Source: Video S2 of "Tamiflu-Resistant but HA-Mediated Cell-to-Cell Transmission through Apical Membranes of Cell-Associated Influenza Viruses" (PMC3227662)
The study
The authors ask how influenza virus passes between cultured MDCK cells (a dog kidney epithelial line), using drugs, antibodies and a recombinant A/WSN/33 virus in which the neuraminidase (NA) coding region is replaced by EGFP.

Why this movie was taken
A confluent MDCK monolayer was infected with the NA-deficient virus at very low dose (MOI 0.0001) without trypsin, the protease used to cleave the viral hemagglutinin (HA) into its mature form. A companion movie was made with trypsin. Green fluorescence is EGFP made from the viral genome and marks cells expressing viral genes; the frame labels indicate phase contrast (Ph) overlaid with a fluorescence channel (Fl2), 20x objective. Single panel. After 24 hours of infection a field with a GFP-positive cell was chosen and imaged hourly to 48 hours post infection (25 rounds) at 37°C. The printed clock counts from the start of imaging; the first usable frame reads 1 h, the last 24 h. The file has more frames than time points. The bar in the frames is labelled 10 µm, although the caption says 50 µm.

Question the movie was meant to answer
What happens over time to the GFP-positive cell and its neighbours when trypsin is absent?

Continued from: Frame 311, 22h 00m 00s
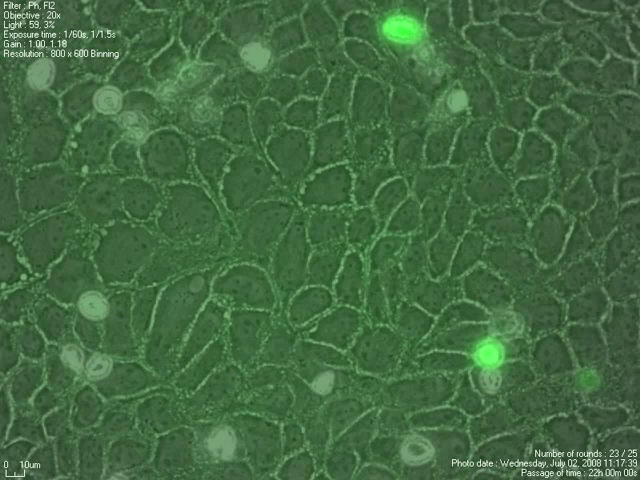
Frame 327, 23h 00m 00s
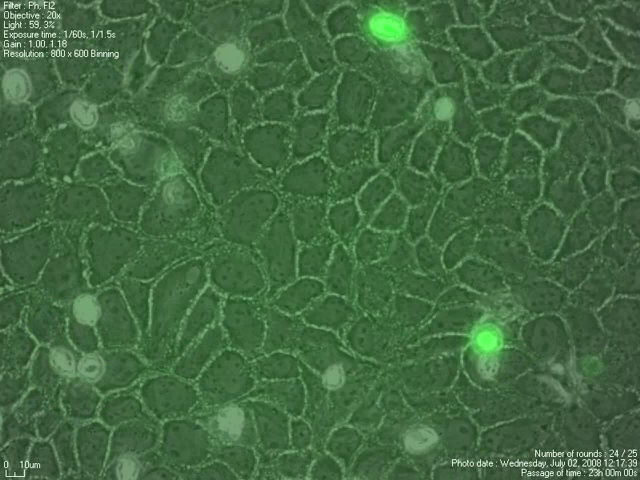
The rounded infected cell is still held in the epithelium at about 47 h post infection, with its EGFP retained. Tapered neighbours still converge on it, consistent with stalled or very slow extrusion. The pale bodies beside it have become more irregular and granular, so they are probably fragmenting cells or large blebs.

The weakly EGFP-positive patch a few cells away has moved with the sheet but dimmed to a faint ring. Established infection should generally accumulate EGFP, so this favours residue or a failing cell over new spread, although a focus change could contribute. Beside it, bright folded strands without clear EGFP have appeared where the sheet looked flat, perhaps a retracting or dying cell, or local buckling.

The upper infected cell has shortened slightly but still tows its wrinkled material. Elsewhere, hazy clumps have shifted relative to the cells beneath, so some are probably loose debris, and their weak signal is not evidence of infection. Visible neighbours of both bright cells still lack cell-filling EGFP.

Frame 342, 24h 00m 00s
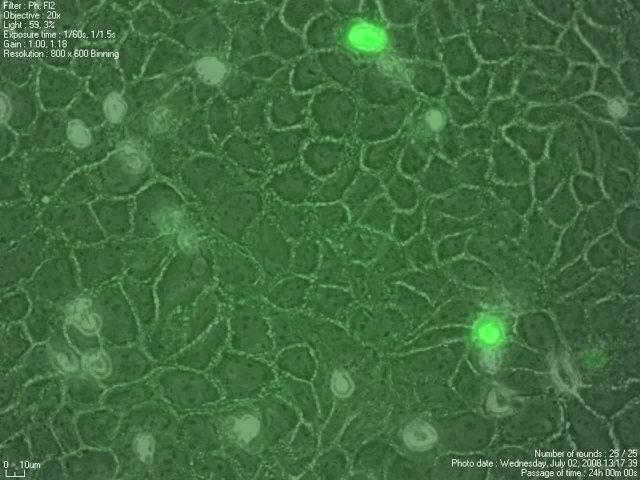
At about 48 h post infection, the system ends without detectable spread: both bright infected cells retain strong EGFP, but no visible neighbour shows cell-filling expression. The rounded cell remains lodged where tapered neighbours converge, with its pale lower body still alongside, so extrusion is unfinished and gross lysis unlikely. The upper cell still tows its wrinkled material.

Near the rounded cell, the folded strands have gathered into a slit-centred oval, favouring a contracting or extruding cell over simple buckling. The weak EGFP patch beside it has changed from a ring to an irregular smear, again more like residue or a failing cell than established infection. A curled, EGFP-negative body is new nearby, shed locally or drifted in.

Prolonged contact therefore did not suffice for visible transmission without trypsin. In the companion movie with trypsin, the same NA-deficient virus spread by this clock time from one cell to a contiguous patch covering about 17 times the first cell's area. Uncleaved HA is therefore the likely block here, and tethering without NA cannot by itself explain it. Very recent entry would still be dark.

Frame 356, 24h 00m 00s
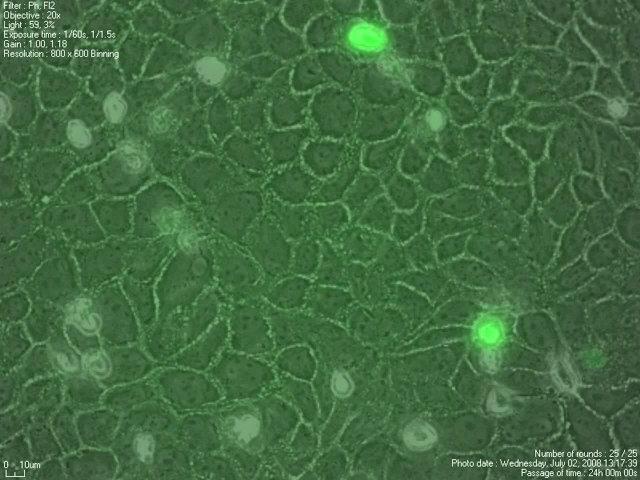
The cells have had no time to change: this is the same 24 h exposure, with the same clock and round number, so the infected cells' steady EGFP and the unfinished extrusion show no new stability.

As the endpoint, about 48 h post infection, it separates viral gene expression from transmission: two cells remain strongly EGFP-positive, while their visible neighbours in a continuous sheet show no cell-filling signal above the diffuse background. That background is strongest mid-field and follows no cell borders, so it is probably uneven illumination rather than weak infection. The hazy, faintly EGFP-positive clumps over the sheet likewise do not fill cells.

Uncleaved HA could let virus bind a neighbour yet fail to fuse in its endosome, but neither step is visible here. The companion virus also lacks NA, yet with trypsin it does pass from cell to cell, which points to HA cleavage as the limiting step and shows that NA loss alone does not prevent local passage. The two movies are single fields from separate runs, so the comparison is strong but unreplicated.

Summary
In influenza infection, HA binds sialic acids and, once a protease has cleaved it, fuses viral and endosomal membranes. EGFP replaces NA here, so it reports viral gene expression but not virion release. At 1 h (about 25 h post infection), one angular MDCK cell in a continuous sheet and one rounded cell above it were EGFP-positive. The embedded cell withdrew its long process by 6 h, leaving faint strands, re-extended by 8 h, then contracted again by 10-12 h. It was a sphere by 17 h and remained so at 24 h, EGFP-rich and held among tapered neighbours, probably in stalled extrusion. A third bright cell entered with the moving sheet at 6 h and kept its EGFP to 24 h, while the original rounded cell left the field after 13 h. The epithelium flowed collectively, then sheared from about 14 h, without opening gaps. EGFP-negative cells kept dividing (mitotic figures at 2, 16 and 19 h) and some rounded up as if being shed. No visible neighbour became clearly EGFP-positive.

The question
Without trypsin, the infected cell kept expressing EGFP, retracted and rounded, but its visible neighbours did not become detectably infected. The 1, 6, 11, 17 and 24 h frames show this. The trypsin companion shows that spread can be seen this way: with the same NA-deficient virus, touching neighbours were EGFP-positive by 5 h, and by 24 h a contiguous patch covered about 17 times the first cell's area. For this field the answer is fairly clear. As a general answer it is partial, because only a few infected cells were followed, some surroundings left view around 13-17 h, and recent entry or infection lacking the EGFP segment would be dark. The nearest thing to an exception is the weakly EGFP-positive material touching the upper infected cell, already weak when it came into view around 5-6 h, which did not brighten over the following hours and in part condensed into a ring at 16 h. It could be a dying cell, a fragment or an abortive infection. Uncleaved HA is the likely cause of the failure, but neither movie shows cleavage or budding, and the two are single, separate runs.

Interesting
1. The embedded infected cell rounds by 17 h yet stays lodged, EGFP-rich, at 24 h. Extrusion may stall because virus-altered adhesion or actomyosin prevents completion. Rounding is clear, stalling moderately likely. Z-stacks with junction and myosin markers, plus a caspase reporter, would test this.

2. Faint EGFP strands outlast the retracting process along neighbours' borders. The far end of the old process can be followed from 5 h to about 15 h as a confined streak carried by the sheet. In other work, actin-rich connections between MDCK cells passed influenza genomes even without HA (PMC8443049), so such strands could in principle carry infection. Here no cell along them became EGFP-positive, so I favour remnants, with moderate confidence. Membrane and actin labelling, electron microscopy and staining for viral RNA or NP would distinguish them.

3. EGFP-negative, phase-bright bodies are more numerous at 24 h than at 1 h, and several move with the cells beneath them. Crowding-driven shedding with continued division, stress from imaging, bystander death or dark infection could explain them, though some drifted in. The increase is clear, its cause is not. Uninfected imaged and unimaged controls, death dyes and NP staining would help.

